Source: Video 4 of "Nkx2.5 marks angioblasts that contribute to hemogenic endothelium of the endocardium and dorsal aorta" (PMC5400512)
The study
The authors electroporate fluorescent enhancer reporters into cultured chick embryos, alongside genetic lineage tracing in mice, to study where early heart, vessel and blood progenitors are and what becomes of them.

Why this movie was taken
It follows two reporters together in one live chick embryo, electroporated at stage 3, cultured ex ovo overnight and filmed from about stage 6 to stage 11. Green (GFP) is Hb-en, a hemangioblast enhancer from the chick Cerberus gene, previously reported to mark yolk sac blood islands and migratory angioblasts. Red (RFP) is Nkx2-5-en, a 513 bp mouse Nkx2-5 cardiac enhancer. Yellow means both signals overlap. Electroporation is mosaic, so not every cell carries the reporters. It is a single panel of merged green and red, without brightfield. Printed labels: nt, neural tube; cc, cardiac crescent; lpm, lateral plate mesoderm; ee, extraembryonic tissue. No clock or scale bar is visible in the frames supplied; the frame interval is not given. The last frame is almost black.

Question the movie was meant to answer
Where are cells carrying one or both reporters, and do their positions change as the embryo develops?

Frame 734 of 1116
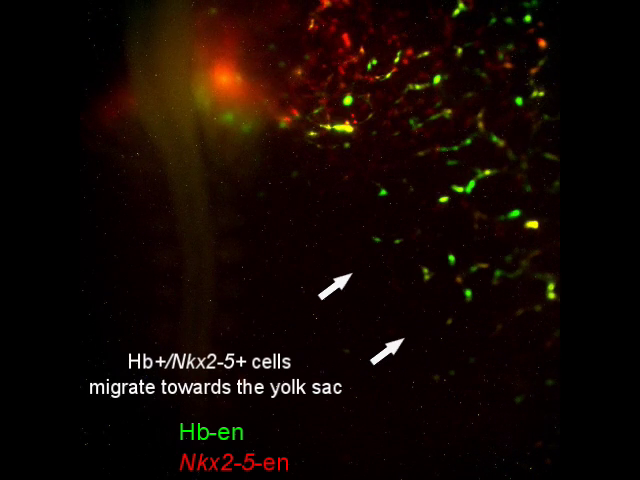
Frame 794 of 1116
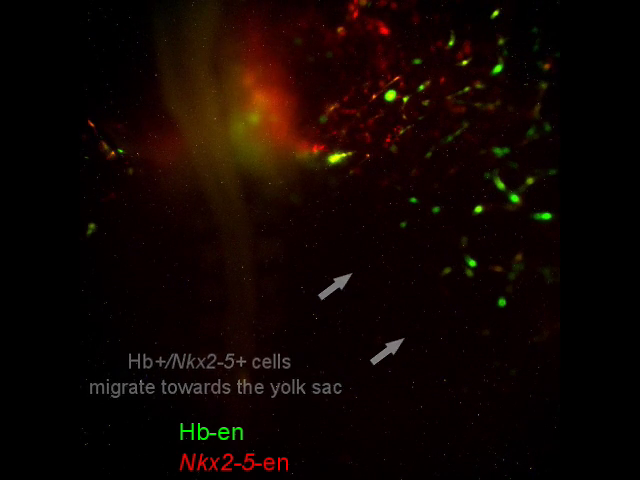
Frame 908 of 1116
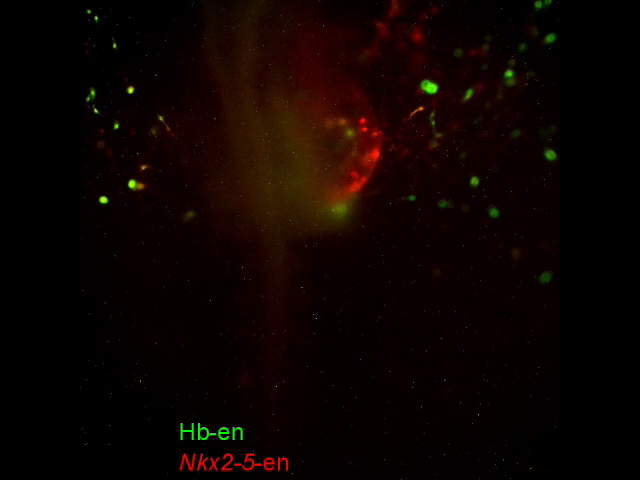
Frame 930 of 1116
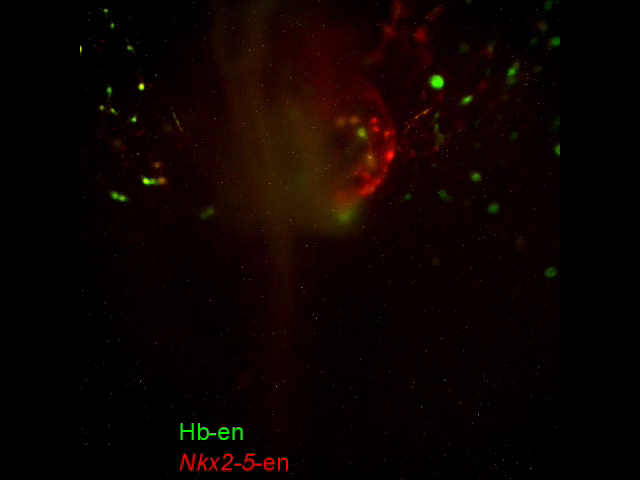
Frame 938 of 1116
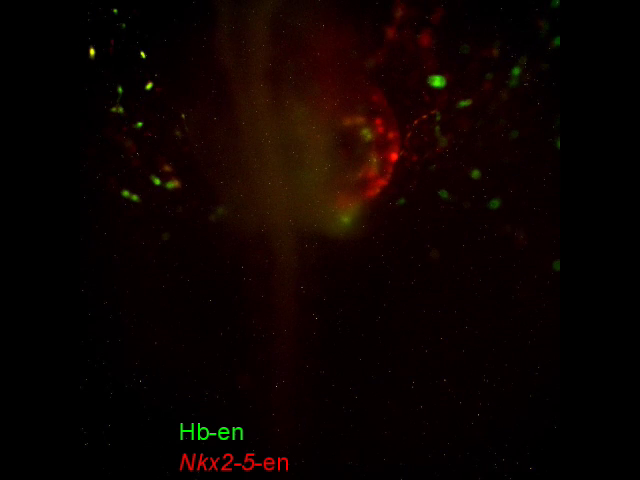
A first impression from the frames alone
The cell that joins the inflow goes through a shape sequence like active mesenchymal migration: front process, body follows, tail left behind. Seen: the cell sends a long process toward the heart (728-734). At 754 the labelled material splits into a main body nearer the heart and a smaller lateral body. By 780 the lateral body has shrunk to a dot lying farther out. At 794-806 the remaining process points away from the heart, and the cell is compact by 831-857. Meanwhile the cell hardly moves sideways in the field although the axis shifts toward it, and it moves backward with the heart's posterior edge. Established: crawling mesenchymal cells often extend a front, bring the body forward, then retract or shed a tail. Inference: the notes read the lost process as retraction and left passive capture open. The reversal of polarity, from medial process to lateral tail, instead suggests the cell crawled along its own process. Division with one dying daughter, or two overlapping cells parting, could look the same.

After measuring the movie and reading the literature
Heart-bound cell parts from a body that vanishes
In one chick embryo, a bright cell that ends up at the heart's entrance separates from a second, cell-sized body that suddenly loses most of its glow, while the cell holds its sideways position as labelled cells on both sides drift outward.

Three tests would decide this and none can be run here: a nuclear marker, a death marker, and depth or unlabelled tissue motion. Everything below concerns one event in one embryo; the two other movies opened cannot resolve such detail.

The first reader saw a cell send a process toward the heart, pull its body forward and leave a tail. The outline is real. A bright double-positive object beside the future inflow grows a heart-facing point from 703-709, stretches, and separates into two bodies by 753. But the lateral body is not a shrinking tail. It is round, about half the area of the medial body, holds roughly 30% of the signal and is stable for four images. Then in one image (771 to 777) it loses 87-89% of its signal in both colours, leaving a sharp dot that fades. The medial body does not gain that signal, and two of two bright neighbours do not dim. Of 211 bright-object steps, two were flagged for sudden loss; the other was a cluster breaking up.

The best account is two cells parting, with the lateral one lost. That it was a cell, and that it died, is inference. Two lobes at 607 and 661-667 suggest a pair; a single compact mass at 637 and 681 speaks against it. Division, or rupture of a large anucleate fragment, remains open.

Did the surviving cell crawl? From 747 to 777 it moves 1 pixel medially while labelled neighbours move 14 pixels laterally on the heart side and 22 on the far side, and a small heart-side neighbour, part of the apparent front process, runs into it. That favours real relative movement. Against it, the rearward motion matches heart-side tissue (13 v 15 pixels), three of 25 other tracks have an equal or larger medial rate, and every five-image window lies inside the null range. Riding a deeper layer drawn along with the heart is equally likely on this evidence. The late lateral tail fits a trailing edge or tension from outward-moving tissue.

The source paper follows what appears to be the same object into the heart tube; its two-hour panels skip the split, and I found no text on a lost companion. Figure 3 is static. In quail, autonomous endothelial motility on top of tissue drift is established.

Verdict: a genuine sequence, misread in its middle step. Tail shedding is unlikely, loss of a companion is the best account, and crawling is undecided. What is new is one anecdote.

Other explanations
1. One crawling cell shedding a tail (first reader): 0.2. For: process, bridge, later lateral tail, medial offset. Against: the shed body is half the main body's area with about 30% of the signal, is round for 4 images, then disappears instead of retracting. A bursting fragment is not excluded.
2. Division with one daughter lost: 0.3 (part of the best explanation). For: two unequal bodies on a thinning bridge. Against: elongated, not rounded, just before separating; lobes earlier at 607-667.
3. Touching or overlapping cells parting, one lost: 0.3 (part of the best explanation). For: lobes at 607 and 661-667. Against: compact at 637 and 681.
4. Focus, movement out of view or display artefact: 0.1 with other causes. Against: remnant sharper, two of two neighbours do not dim.
For the MOTION, separately: passive carriage by a deeper layer drawn with the heart, 0.5. For: y motion matches heart-side neighbours (+13 v +15) and follows the heart's rear edge; other tracks have equal residual rates. Against: no sideways motion while labelled cells on both sides move laterally. Depth is unknown, so this cannot be settled.

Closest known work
PMC5400512 (source, opened): apparently the same cell and destination; no partner body, loss or shape sequence found. PMC2939056 (opened in part) is the nearest other paper: in Tie1:H2B-YFP quail, subtracting tissue motion leaves autonomous endothelial motility, with frequent division and vitelline endothelial cells moving medially to the aortae. Same: avian endothelial precursors at overlapping stages, active plus tissue motion. Differs: nuclear label, trunk vessels, no partner loss in the passages read. PMC4689221 (opened in part): zebrafish angioblast migration in another tissue. PMC5298878 and PMC12170898: search abstracts only, not opened. LEFT AS NEW: one unmarked anecdote, a cell-sized companion lost beside one heart-bound cell.

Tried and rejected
The first motion null was discarded: its 3 px link gate could not contain movements as large as the target's. A 9 px gate showed the target inside the null range. A whole-track test left it largest in net offset but matched in rate by 3 of 25. A check residuals before 747 mix both lobes and are not used; its long-track nulls had only 4-11 tracks. Reabsorption of the lateral body was rejected by the signal budget; focus loss is unlikely. Heart-side comparison stops at 807 for want of neighbours.

